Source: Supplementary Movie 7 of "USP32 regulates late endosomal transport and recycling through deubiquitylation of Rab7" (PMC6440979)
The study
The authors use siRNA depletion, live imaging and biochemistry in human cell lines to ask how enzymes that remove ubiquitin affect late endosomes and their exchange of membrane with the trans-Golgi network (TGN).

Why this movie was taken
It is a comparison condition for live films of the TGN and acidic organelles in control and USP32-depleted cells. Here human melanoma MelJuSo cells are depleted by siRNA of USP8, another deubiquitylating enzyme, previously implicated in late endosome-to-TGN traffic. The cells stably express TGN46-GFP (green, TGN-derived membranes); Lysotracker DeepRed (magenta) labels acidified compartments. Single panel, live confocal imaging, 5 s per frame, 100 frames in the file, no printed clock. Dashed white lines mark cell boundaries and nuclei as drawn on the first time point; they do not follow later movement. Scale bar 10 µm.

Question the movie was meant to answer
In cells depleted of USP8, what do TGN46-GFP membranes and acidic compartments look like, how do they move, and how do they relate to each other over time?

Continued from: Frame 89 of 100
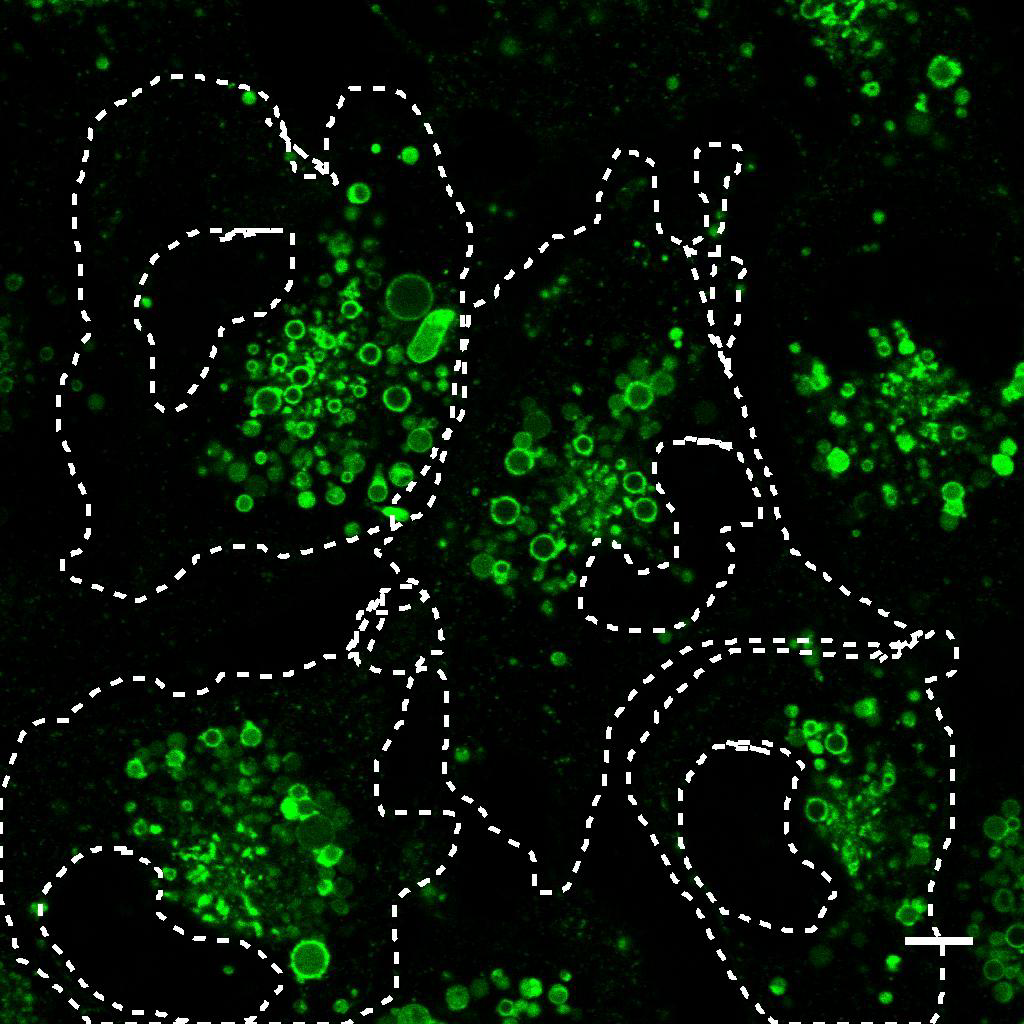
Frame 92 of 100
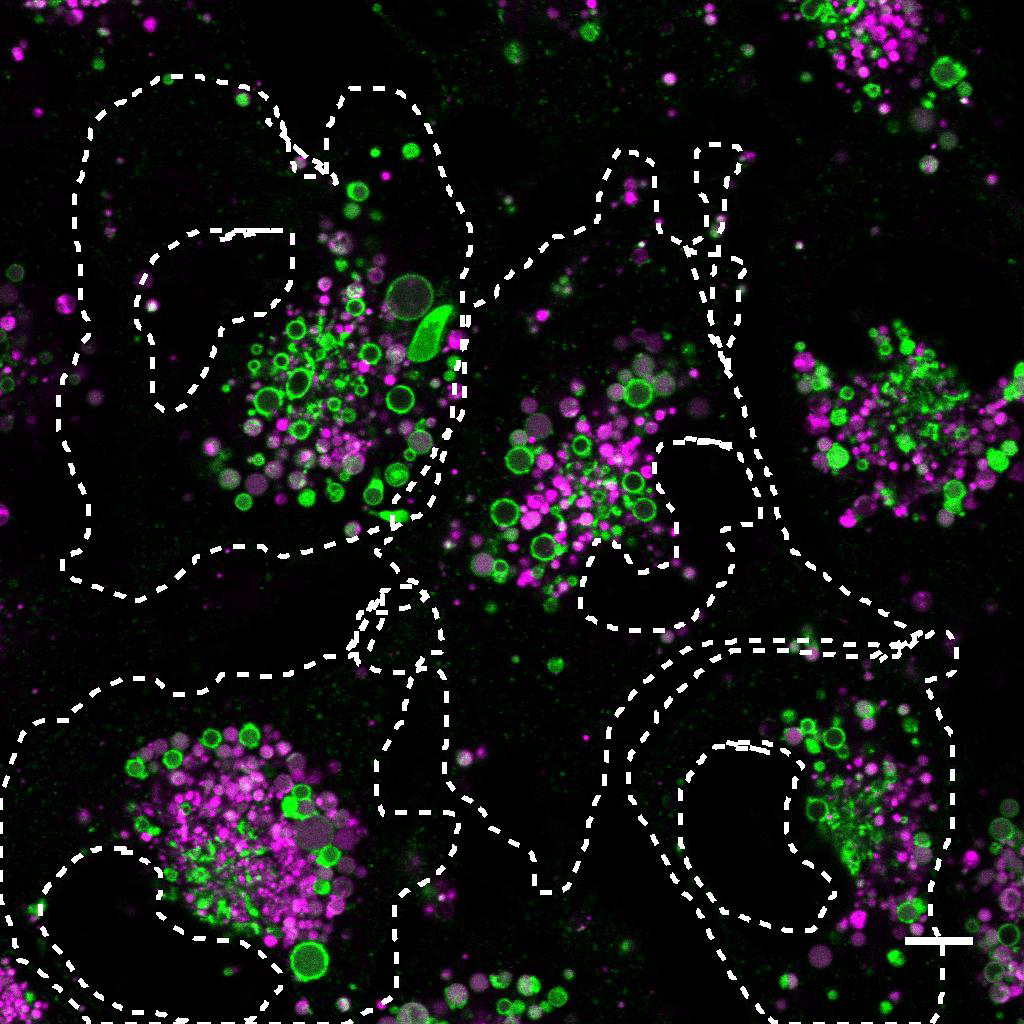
Two TGN46 vacuoles in the upper-left cell almost certainly fuse, which makes homotypic merging a repeated behaviour of these swollen organelles. Deep in its perinuclear cluster, two rings roughly 2.5 and 3 µm wide have stayed in contact with a wall between them until 445 s. One 5 s step later the wall is gone and a single elongated profile, about twice as long as wide, replaces both; in the next step it has already shortened to about 3.5 by 4.5 µm. The lumen in section, 6–7 µm², matches the sum of the two before, so the joined membrane is conserved and is rounding up, which a shift in focus would not readily produce. The lumen shows no clear Lysotracker, also in the study's close-up film where that signal is uninterrupted, so fusion with an acidic lysosome is not indicated.

Nearby, the packed TGN46 body narrows to a sharp point, and the stretched cap of the former snowman vacuole becomes shorter and broader while the rod keeps its tip. Tension on these membranes is probably uneven and transient.

Lysotracker returns in every cell after a longer dropout of about 15 s, again in the same clusters, so acidic endolysosomes kept their proton gradients throughout.

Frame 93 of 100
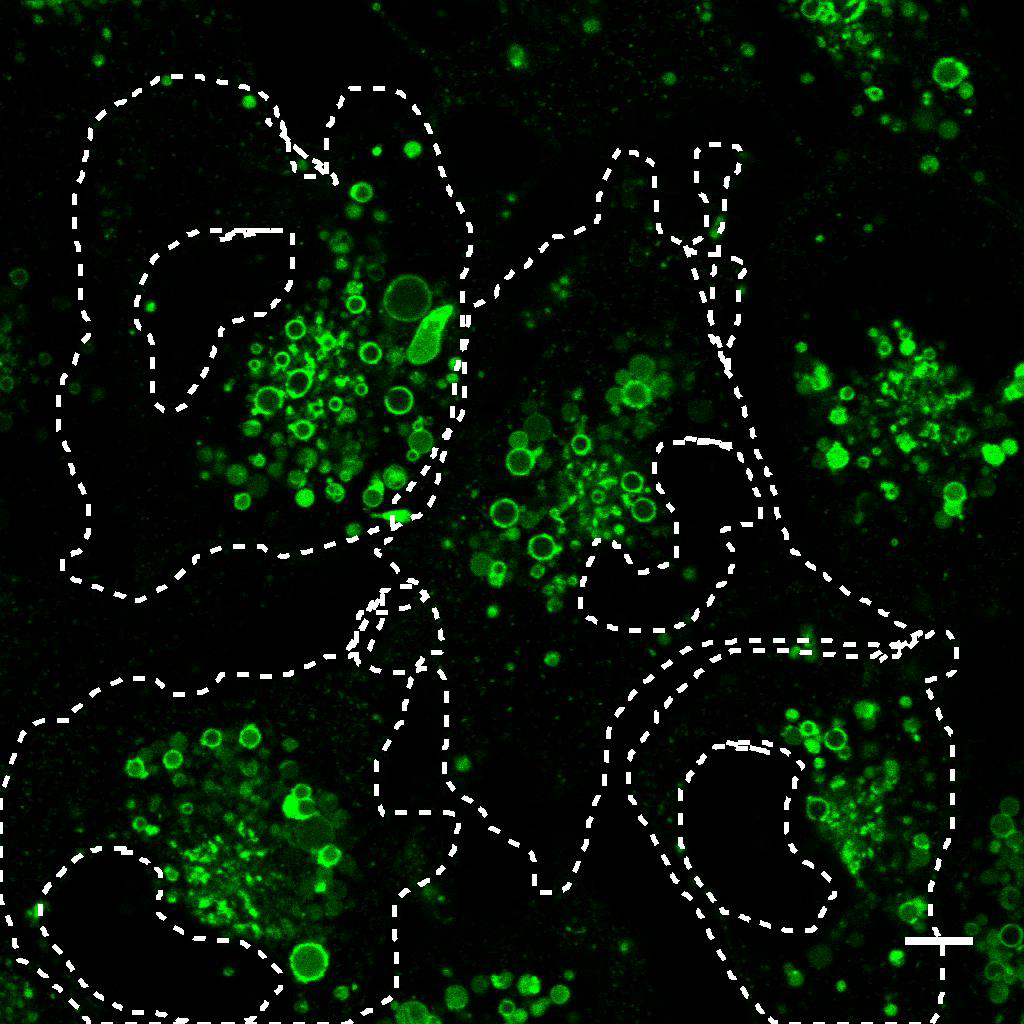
The fused TGN46 vacuole in the upper-left cell relaxes toward a sphere: within this 5 s step its lumen goes from clearly oval, about 1.3 times as long as wide, to nearly round, while its area in section stays about 6 µm². Rounding at constant size within 10 s of losing the wall is what two membranes joined by homotypic fusion should do under their own tension, and it makes a simple change of focus less likely.

Lysotracker vanishes from every cell in one 5 s step while TGN46 membranes barely move, a fourth loss of the far-red channel like the three that reversed, so acidity cannot be judged here.

With TGN46 alone, the lower-left cell shows how separate neighbouring membranes remain. A bright TGN46 body cups a dimmer round vacuole that held moderate Lysotracker in the previous frame, and the sharp difference in TGN46 between them argues for close apposition without free mixing. The large vacuole beside it remains a dim TGN46 disc. In the central cell's lower periphery, the dual-labelled organelle persists, but its acidic neighbour again leaves no clear TGN46 trace.

The stretched cap of the former snowman vacuole is fainter, while the rod keeps its fine tip, so the tension on these membranes probably persists unevenly.

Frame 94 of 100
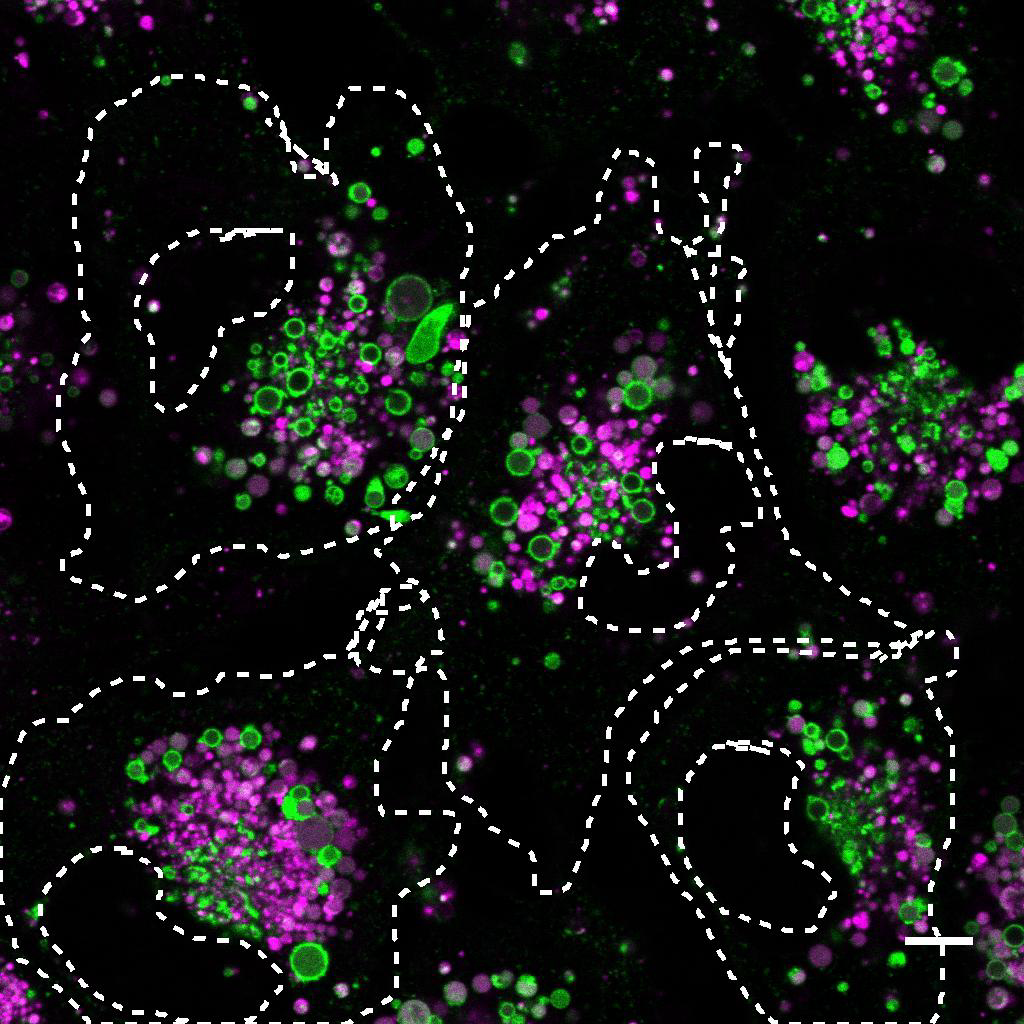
The acidic endolysosomes still hold their proton gradients: Lysotracker returns to every cell within one 5 s step and in the same clusters, so the fourth disappearance was again loss of the far-red channel.

With both signals back, the lower-left cell's tight pair stays unmixed. The round vacuole cupped by the bright TGN46 body contains moderate Lysotracker, while the body itself shows none clearly, so close apposition has not become free exchange of membrane or lumen. In the central cell's lower periphery, the acidic spot again lies beside the dual-labelled organelle.

In the upper-left cell, the bright cap of the former snowman vacuole sharpens once more and points into the cluster above its rounder base, and the rod keeps its fine tip. Renewed pulling or a tilt into focus could explain this. The newly fused TGN46 vacuole is now almost round and still single, with no clear Lysotracker in its lumen, so its relaxation is essentially finished within about 15 s of the wall's loss. A pair of small TGN46 rings clarifies below the central cluster, probably by entering focus. The largest vacuole is unchanged.

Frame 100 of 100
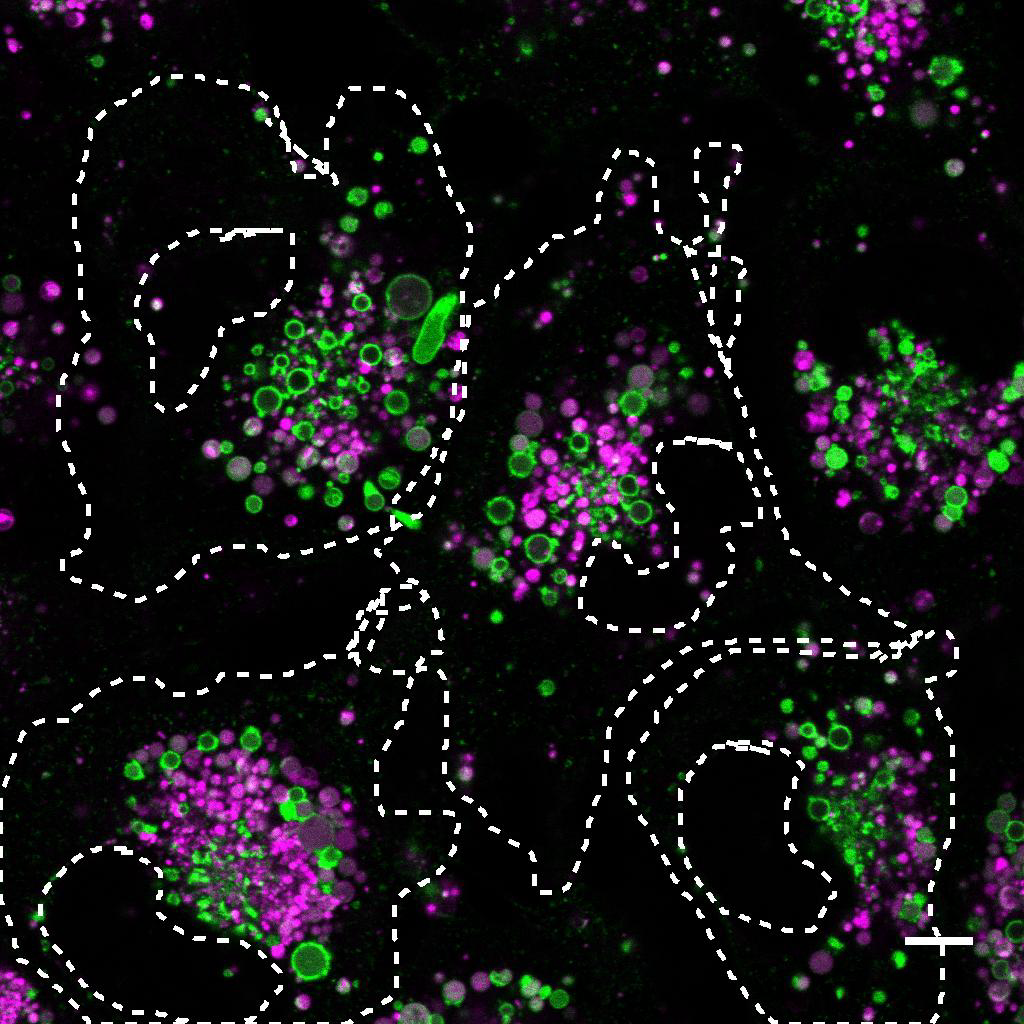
By the end of the movie, the USP8-depleted cells still transport small TGN46 organelles around large, slowly shifting vacuoles. Below the central cell's cluster, a TGN46 organelle travels about 4.5 µm outward in 10 s, roughly 0.45 µm/s, then stalls for 20 s. That suggests a short kinesin run ending in detachment or tethering. The paired small rings nearer the cluster move apart, so their contact was reversible or only overlap.

In the upper-left cell, the packed TGN46 body becomes a narrower, blunt rod nearly 12 µm long with a bright rim; it lengthens and thins while its area in section stays the same, so it is being stretched or is turning into the plane. The pointed organelle near the cell edge pivots in the last 5 s, from changing tension or tilt. The three merged TGN46 organelles remain single, in keeping with homotypic fusion.

Lysotracker persists throughout, and the largest vacuole neither swells nor gains clear signal. TGN46 vacuoles and acidic organelles therefore touch and partly share TGN46 but show no wholesale mixing over about 8 min. The study's control film keeps TGN46 in compact ribbons with few vacuoles, so this state goes with USP8 depletion, although one film of each cannot prove the cause.

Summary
TGN46 cycles between the TGN, cell surface and endosomes, while proton pumping acidifies endolysosomes. In these USP8-depleted cells, both populations crowded beside the nucleus throughout the roughly 8 min movie. TGN46 marked short tubules at the cluster cores, ringed vacuoles with little Lysotracker, and the dim lumens of many acidic organelles. In the study's control film (Movie 3), TGN46 instead forms one compact ribbon per cell, with few vacuoles.

Large vacuoles mostly drifted slowly without swelling. Smaller organelles were more mobile: an acidic cluster moved inward about 7 µm in the first 35 s, probably by dynein, and a TGN46 organelle jumped outward about 5 µm between 355 and 360 s, consistent with kinesin, then sprang back about 2 µm. A snowman-like TGN46 pair touched by 175 s and had separated by 315 s. Three TGN46–TGN46 pairs merged, at about 295, 335 and 450 s, each within one 5 s step and then rounding up. Four Lysotracker losses (405, 425, 440–450 and 460 s) are missing far-red frames, not de-acidification: the study's close-up of the same recording (Movie 8) keeps the signal.

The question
The movie answers much of it. TGN46 occupies enlarged vacuoles as well as core tubules, and these intermingle with acidic vesicles (frames 1, 49, 100). Large vacuoles shift slowly while small organelles make occasional runs (frames 1–11, 72–74, 94–96). Many acidic organelles also carry TGN46, and comparing adjacent frames with and without Lysotracker (81–83, 85–87) supports this overlap. Bright rings stay largely Lysotracker-poor despite long contact, with no wholesale mixing; they merge with each other instead.

Against the control, ribbon loss and vacuolation go with USP8 depletion. They differ from USP32 depletion (Movie 5), where a dense TGN persists and TGN46 coats acidic organelles spread through the cell. One field per condition cannot exclude off-target effects, one optical plane cannot fully prove fusion, and neither marker reports small-vesicle exchange.

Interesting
1. TGN46 distribution differs with acidity: bright rings mostly lack Lysotracker, whereas acidic organelles often contain dim TGN46 discs (frames 81–83). With the far-red channel missing, about two thirds of acidic spots still showed TGN46, against about a third of the cluster area. ESCRT may sort TGN46 inward as endosomes acidify. The pattern is fairly secure, the mechanism is not; acid quenching of GFP may also dim the discs. Test with an acid-stable tag, immuno-electron microscopy and ESCRT depletion.

2. The packed TGN46 body in the upper-left cell first enlarges in section, from about 19 to 34 µm² by 300 s, then elongates from about 8 to 12 µm while thinning from 5 to under 4 µm at constant section area (frames 1, 49, 61, 100). The adjacent vacuole stays about 6.5 µm wide. Stretching under tension, unfolding, or tilt into the plane could explain this. Test with volumetric imaging, correlative electron microscopy and nocodazole.

3. All three mergers join TGN46 organelles without visible Lysotracker entry (frames 59–61, 67–69, 90–93). In the two ringed cases the merged lumen's section equals the sum of the two before. In other work, endosomes enlarged by USP8 loss stay distinct from lysosomes, and extra homotypic fusion was proposed (PMC11584181); the vacuoles here could grow the same way. Fusion itself is likely, its selectivity less certain; test with fast z-stacks, photoactivated TGN46 and Rab5, Rab7 and SNARE perturbation.

